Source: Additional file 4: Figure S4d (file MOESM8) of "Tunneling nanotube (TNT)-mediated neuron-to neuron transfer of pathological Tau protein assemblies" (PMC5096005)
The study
The authors use cultured mouse neuronal CAD cells and rat primary cortical neurons to study tunneling nanotubes (TNTs), thin actin-containing membrane bridges that connect distant cells, and their relation to the protein Tau.

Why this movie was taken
It is part of the basic description of TNTs in CAD cells; no Tau treatment is mentioned for it. Cells were co-infected with lentiviral vectors encoding GFP-actin and mCherry-tubulin and filmed live 24 h later at 37 °C and 5 % CO2. Only GFP-actin is shown, in white, so brightness reports actin; tubulin is not displayed. Single panel, inverted Nikon fluorescence microscope, 40× air lens (NA 0.9). The legend gives one image every 17.28 s for 1 h, but the file has only 57 frames, so it may be a shortened or subsampled version and the real time per frame is unsure. No clock or scale bar is visible in the first and last frames.

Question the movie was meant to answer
How do actin-containing extensions of these cells behave over time, and do connections between cells appear, change or disappear, and in what way?

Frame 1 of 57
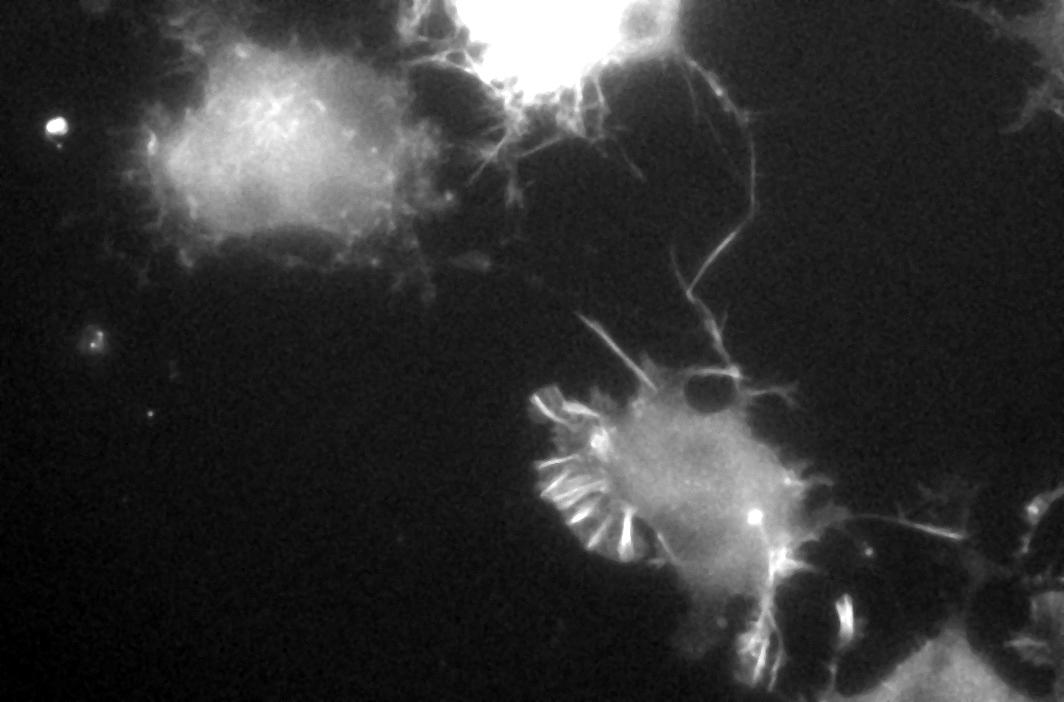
CAD cells, a mouse neuronal line, build their surface protrusions from actin: parallel filament bundles, lengthened at their tips, push out filopodia, while branched networks drive flat lamellae. In other work, some thin actin-containing extensions persist as tunneling nanotubes, membrane bridges that hang above the substrate and can carry cargo between cells. Such bridges can arise when a filopodium reaches a neighbour or when touching cells move apart (PMC5180355), and the movie can show whether either happens here. GFP-actin reports the actin in each extension, but not whether two cytoplasms are continuous.

The cells are already probing their surroundings actively. The central cell spreads a fan-shaped lamella stiffened by radial actin bundles on one flank, and extends a straight filopodium toward the gap between its two upper neighbours. This filopodium may not be free: a much fainter, beaded actin strand runs from near its tip to a small actin-rich node beside the upper-left cell. That strand is either a second candidate bridge or a retraction fibre left on the substrate. A long, thin actin process spans from the very bright cell above to the central cell's upper edge, beside an actin arch framing a dark round space, perhaps a vacuole or a gap. The process bends sharply midway, where a short spur branches off; this may be where two filopodia meet, or an adhesion point pulling on one strand. So it is a candidate bridge, with its tension, attachment to the substrate and open-endedness unresolved. Another thin process reaches toward the cells at lower right.

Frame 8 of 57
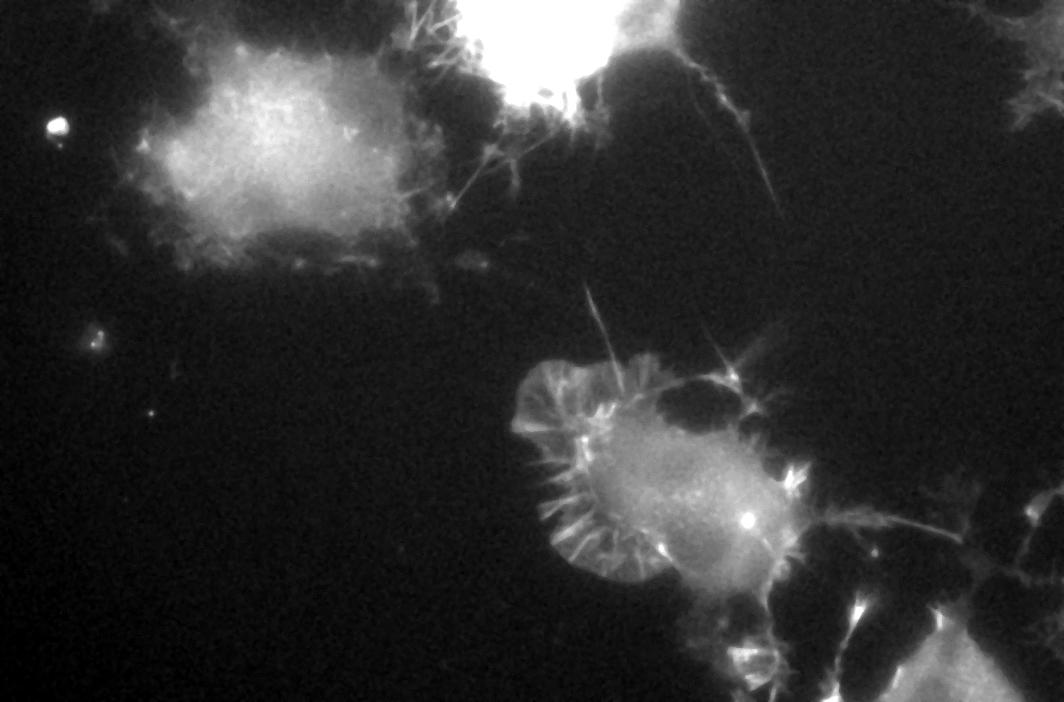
The central cell and the very bright cell lose their candidate bridge. At frame 2 the lower half's tip projects slightly past the bend where it meets the upper half, and by frame 4 a gap separates them. The halves then behave independently: the upper one stays long and swings outward as it straightens, while the lower one points back toward the upper tip at frame 6 and folds into a short stub by frame 7. This favours two filopodia, one from each cell, touching or overlapping, over one continuous tube. A weak contact that let go is likely, since the upper half shows no strong recoil, but a broken tube or a segment leaving focus remains possible.

As this link parts, another forms. The very bright cell extends a straight filopodium to an actin spot at the upper-left cell's edge, touching it from about frame 6 and holding on at frame 8. Extension alone makes this contact, without the cell bodies separating; fusion is unproven.

Meanwhile the central cell fills its separate ribs into a continuous ruffled lamella that advances around the upper flank, probably through branched actin assembly between the bundles. Its long filopodium pivots upright without clearly lengthening, while the faint strand to the upper-left node persists. The space beneath the actin arch widens, and the process toward the lower-right cells persists, its base gaining side spikes.

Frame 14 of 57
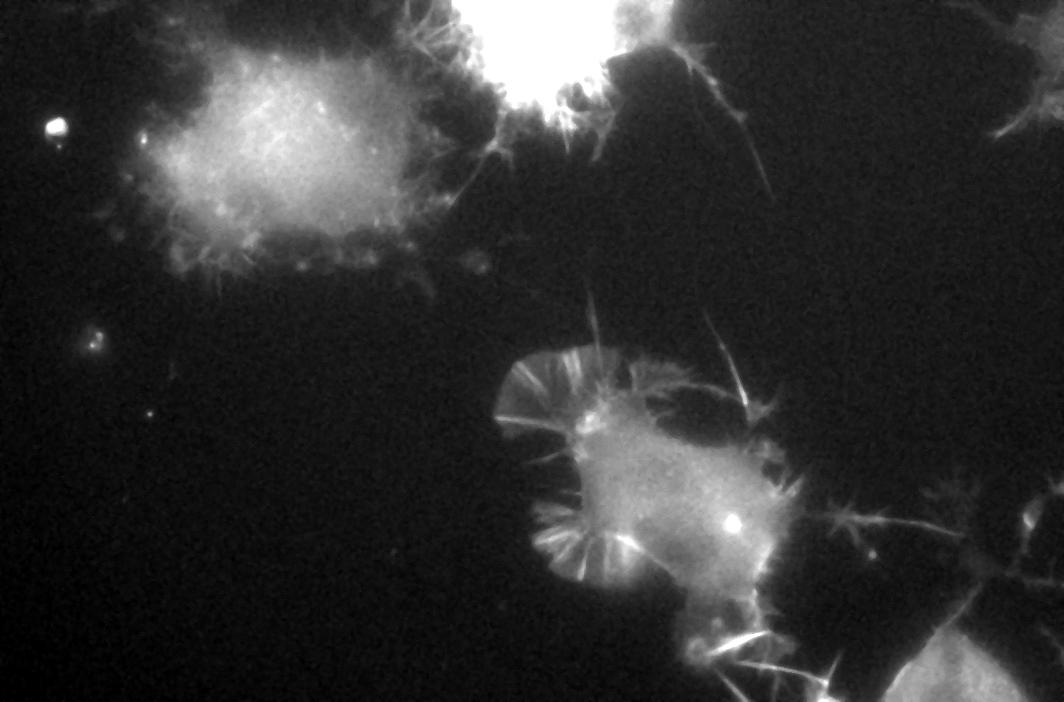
The central cell splits its continuous lamella into two fans: the middle edge withdraws to the cell body while the upper fan keeps advancing and the lower one shrinks. Local shifts in the balance between actin assembly and retrograde flow or contraction probably drive this. Actin piles up at the lower fan's base, then disperses by frame 14, perhaps as the membrane folds back and reopens. Ruffling creeps along the arch, and fine spikes edge the dark space, favouring an open gap over a vacuole.

At the stub left from the lost bridge, the thin side spur that had branched from it becomes a long, straight filopodium. It keeps the spur's direction and roughly triples in length between frames 12 and 14, so fast tip growth or tilting into focus could explain it, rather than regrowth of the parted strand itself. The process toward the lower-right cells thins near the central cell, leaving only a faint link to its spiky node.

Below, a neighbour's process swings over, and by frame 12 a strand runs toward the central cell's lower protrusion. This suggests a new contact made by a pivoting filopodium, although fusion is unproven. The triangular neighbour also lifts a filopodium off its apex, which reaches toward the faint actin node among the lower-right cells.

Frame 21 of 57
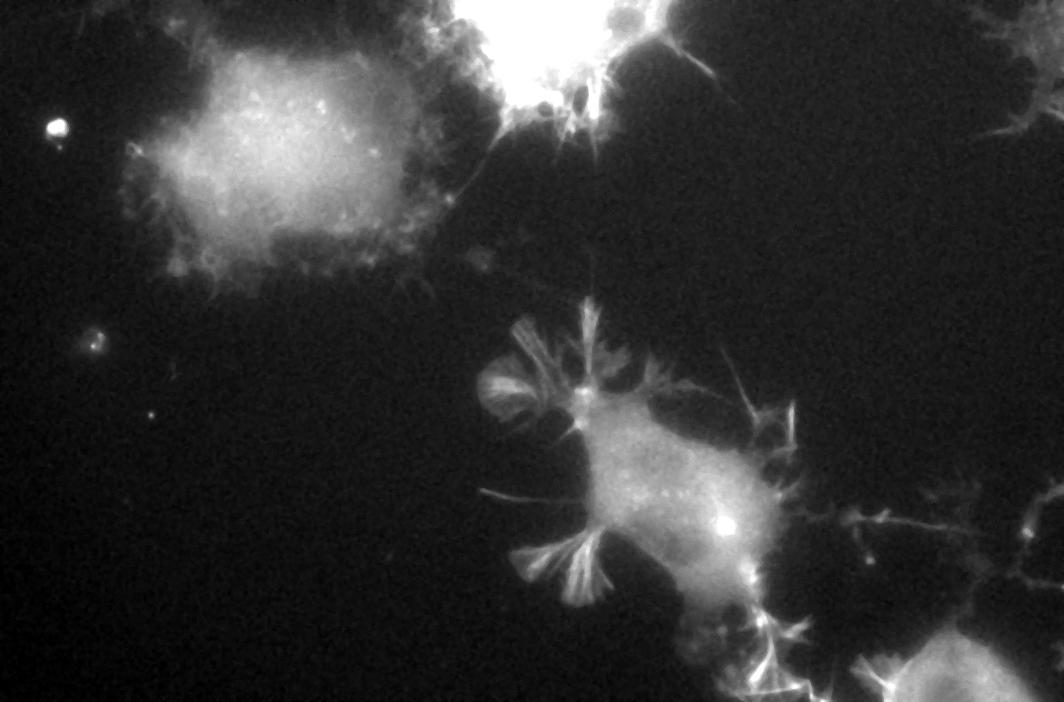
The central cell takes its two fans apart into narrow, actin-ribbed lobes. The thin veil between the ribs withdraws while the bundles remain: the upper fan splits around frames 17 to 19 into three stalked lobes, and the lower one narrows to two tufts. This probably means that branched assembly no longer keeps pace with retrograde flow or membrane tension, while cross-linked bundles turn over more slowly. One rib at the lower fan's edge separates and lengthens into a lone filopodium by frame 19, then holds its length, so lamella and filopodium can interconvert here.

The very bright cell draws back the free half of the lost bridge over several frames. That suits gradual retraction, although tilting out of focus could contribute. The stub-derived filopodium persists, dimmer and shorter, so it was not a fleeting structure.

The faint link toward the lower-right cells survives, as does a straight strand between the two upper cells. At the lower protrusion, the contact's bundles pivot and rearrange without a clear break. The triangular neighbour opens a new fan on its facing side.

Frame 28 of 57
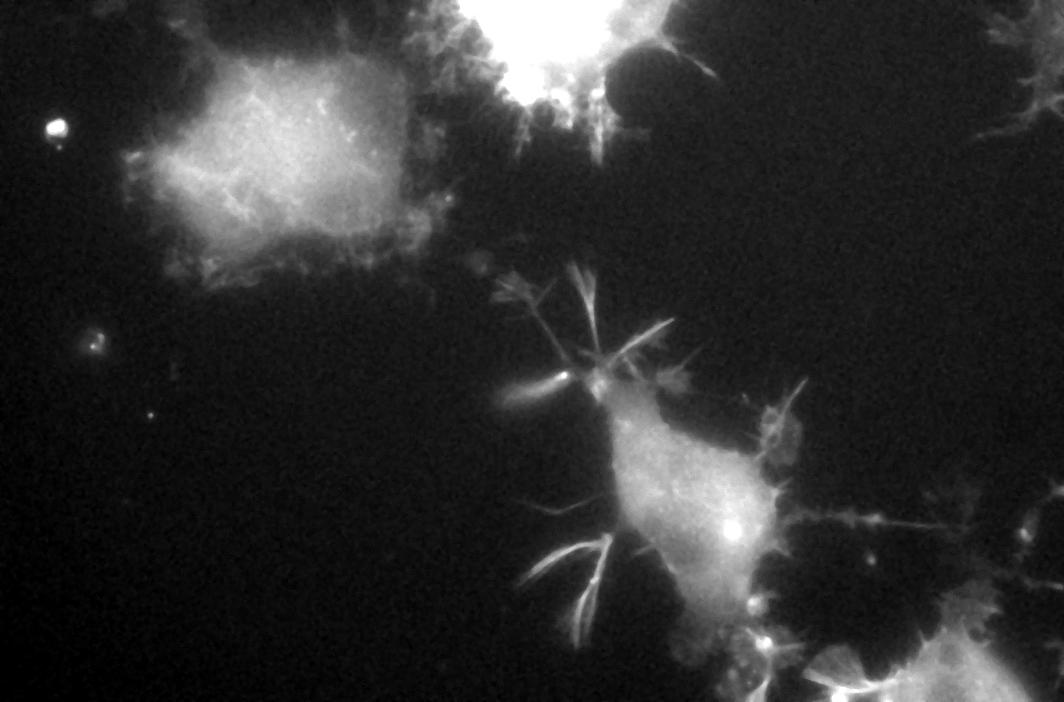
The central cell converts its remaining lamellar lobes into slender actin bundles. The upper lobes narrow to stalks, one lengthening and ending in a feathery tuft, while the lower tufts become two curved rods. Their sheets may also be folding edge-on: the rounded lobe becomes a bright rod around frame 25, then blurs as it swings out of focus. The nearby cell edge draws inward, so contraction or lost adhesion may lengthen stalks without tip growth. The lone filopodium dims and bends by frame 28, suggesting slack.

The two upper cells lose their connecting strand, which fades until undetectable by about frame 26 as the very bright cell's facing spikes reorganize; rupture, release and defocus cannot be separated. The stub-derived filopodium also disappears, and the arch opens, confirming a gap rather than a vacuole.

By contrast, the link toward the lower-right cells becomes straighter and more continuous near the central cell, perhaps under tension, and loses its side spur. The triangular neighbour enlarges its facing fan and opens another at its apex, while bundles at the lower contact shrink and rearrange.

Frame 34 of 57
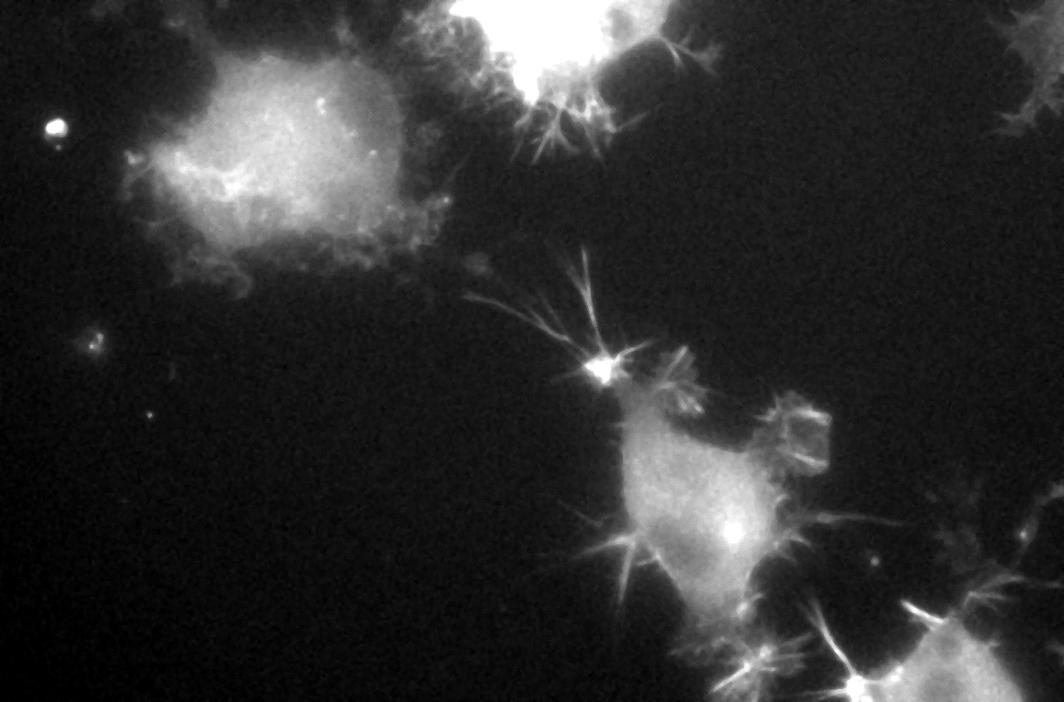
The central cell concentrates actin at its upper pole while building a new lamella on its upper flank. The blurred rod becomes a compact spot within one frame, then joins the pole by about frame 31, leaving a bright hub of radiating filopodia. Tilting upright probably explains the abrupt shortening, while retrograde flow or contraction may draw the bundles together. Another rib kinks and shortens, and the lower rods retract into short spikes. The feathery tuft becomes slender filopodia pointing toward the upper-left cell. The leading one still ends short of that cell, while a shorter one lies along the course of the faint strand to the node beside it, so contact with that older strand is possible.

On the flank, a small loop opens into a veil between stiff ribs from frame 30 onward, so lamellar assembly resumes locally even as other protrusions retract.

The link toward the lower-right cells loses its bead and now ends in the gap as a tapered filopodium. Its earlier straightening therefore did not signal lasting stability; detachment, rupture or defocus all fit. The triangular neighbour condenses both its fans into bright bundles, and the lower contact rearranges into a starburst with no clear bridge to that neighbour.

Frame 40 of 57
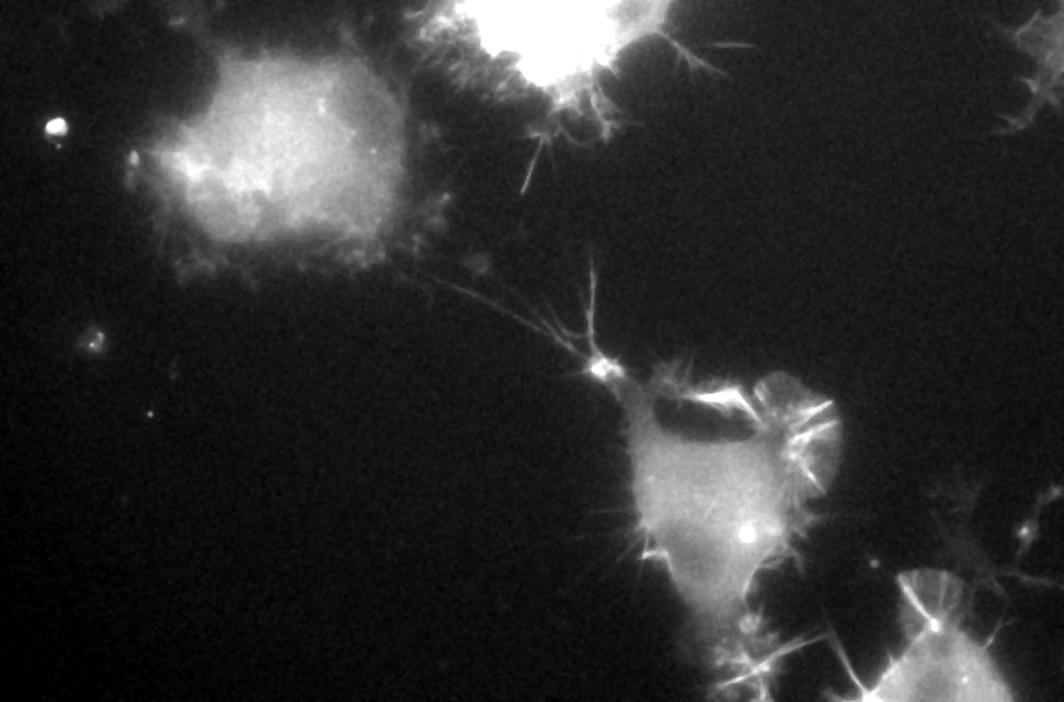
The central cell rebuilds an actin arch by bringing two of its own lamellae together. One small ruffle opens into a ribbed wedge by frame 36, then sweeps sideways while the flank veil grows into a rounded fan. Their edges meet around frames 38 to 39, enclosing a dark gap beneath a thick, bright bundle. Branched assembly probably spreads the sheets, while folding or bundling brightens the span. Overlap or adhesion suffices to explain this; membrane fusion is unproven.

The upper pole keeps its hub and extends a fine filopodium almost to the upper-left cell's blurred edge, so contact is possible but unresolved. The very bright cell grows a new straight filopodium from frame 38, while the remnant of the lower-right link fades away.

The triangular neighbour's apical rod reopens into a ribbed fan by frame 40, suggesting that its earlier condensation was at least partly a sheet folding edge-on. Below, a starburst spike now reaches that cell's filopodium, a renewed candidate contact between two protrusions.

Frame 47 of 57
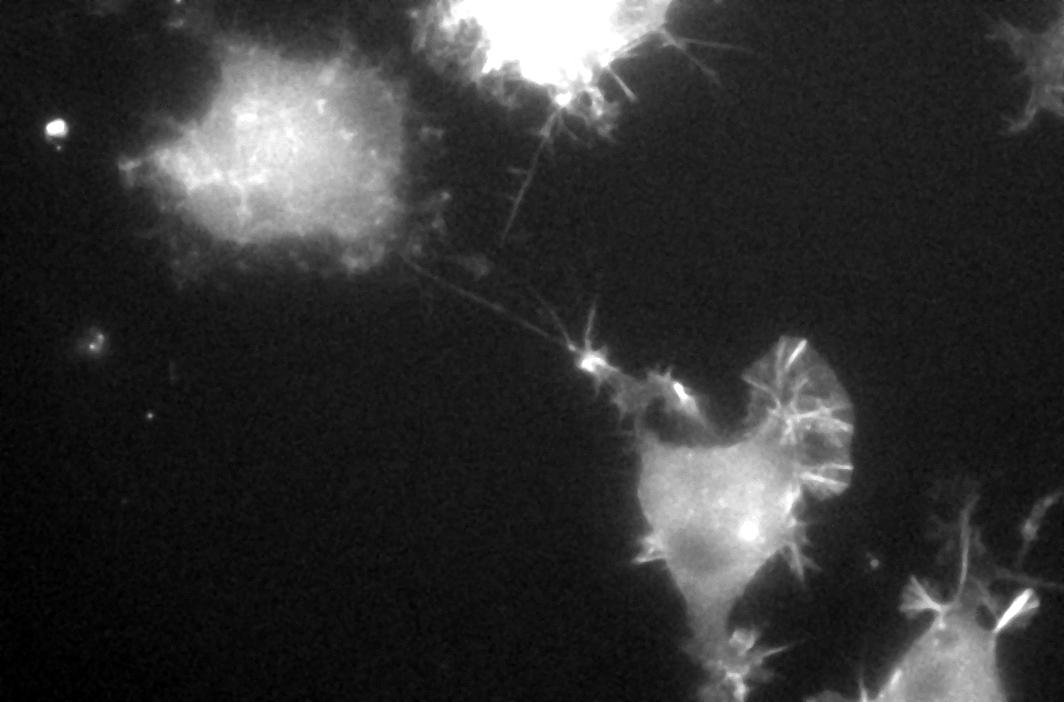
The central cell opens its actin arch again: the thick bundle parts from the flank fan at frame 43, then swings down toward the cell body as a short lobe by frame 45. Such a clean separation favours overlap or weak adhesion between the two lamellae over fusion. The freed fan keeps widening, with ribs converging on a common node, so branched assembly probably still outpaces retraction there.

The triangular neighbour turns its apical fan into a rod by frame 42, which then lengthens and thins into a long process reaching a faint, blurred structure beyond. Folding alone cannot explain this lengthening, so tip growth or sliding of bundled filaments probably contributes. It opens a new fan beside it, but the lower candidate contact is lost as both protrusions shorten.

The central cell's upper pole reduces its spray to one main straight strand reaching the upper-left cell's edge, and its hub shifts slightly that way. That suits an attached, tensed filopodium, a stronger candidate connection, though continuity remains unproven. The very bright cell's filopodium also lengthens and gains side spikes.

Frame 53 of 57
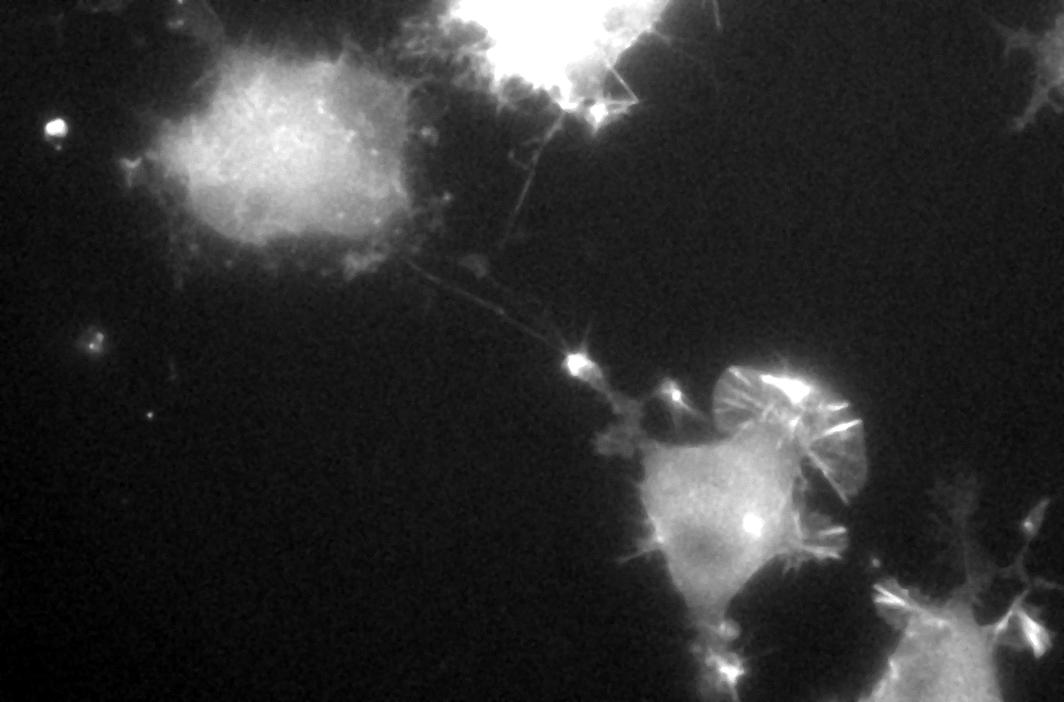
The central cell keeps its strand to the upper-left cell while remodelling the protrusion that anchors it. The upper pole loses most of its other filopodia and condenses into a bright knob, while a small ruffle appears at its base. The strand bows around frames 50 to 52 and is straighter by frame 53, so it stays attached through changing tension. That fits a flexible tether, though whether the cytoplasm is continuous is still unknown.

The flank fan first rounds out and spreads. From frame 52 actin concentrates along its upper margin, probably because the sheet folds back into a ruffle, although a local burst of assembly could contribute. Below it, the cell fills its short spikes with a new veil by frame 52, which opens into ribs at frame 53.

The triangular neighbour opens its rod into a fan by frame 50, again showing reversible sheet folding. Its long process loses its distinct actin core, leaving a diffuse, feathery extension; bundle disassembly or defocus could explain this.

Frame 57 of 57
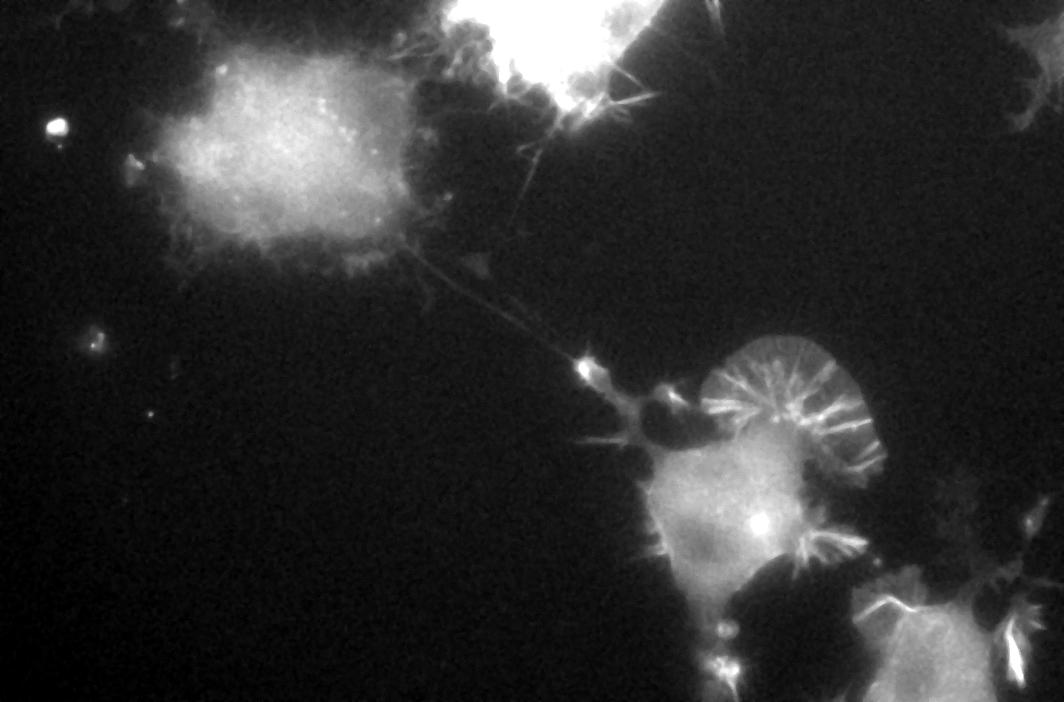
The central cell unfolds its flank lamella instead of retracting it. The fan flattens into an actin-rich band at frames 54 to 55, then reopens within one frame and by frame 57 carries radial ribs beneath a smooth, thin veil. So rapid a reversal supports folding over a local burst of assembly; the widening afterwards probably adds branched actin at the edge. The small veil below also collapses into a rod and reopens into ribs, and the ruffle at the upper pole's base becomes a filopodium.

The strand to the upper-left cell lasts to the end, even as its anchoring knob dims and lengthens, so its attachment does not depend on a fixed actin hub. A fainter strand runs beside it from the pole to the node next to that cell, the same course as the strand present at the start. So the new link lies alongside an older one, which may have guided it but could also be a retraction fibre. In other work, single nanotubes of CAD cells seen by light microscopy are mostly bundles of thinner tubes (PMC6341166); these two strands stay visibly separate. The main strand arose by filopodial extension, without the two cell bodies moving apart; open-endedness remains untested.

The very bright cell's free filopodium shortens and dims, while the triangular neighbour spreads a new veil behind a bright ruffle.

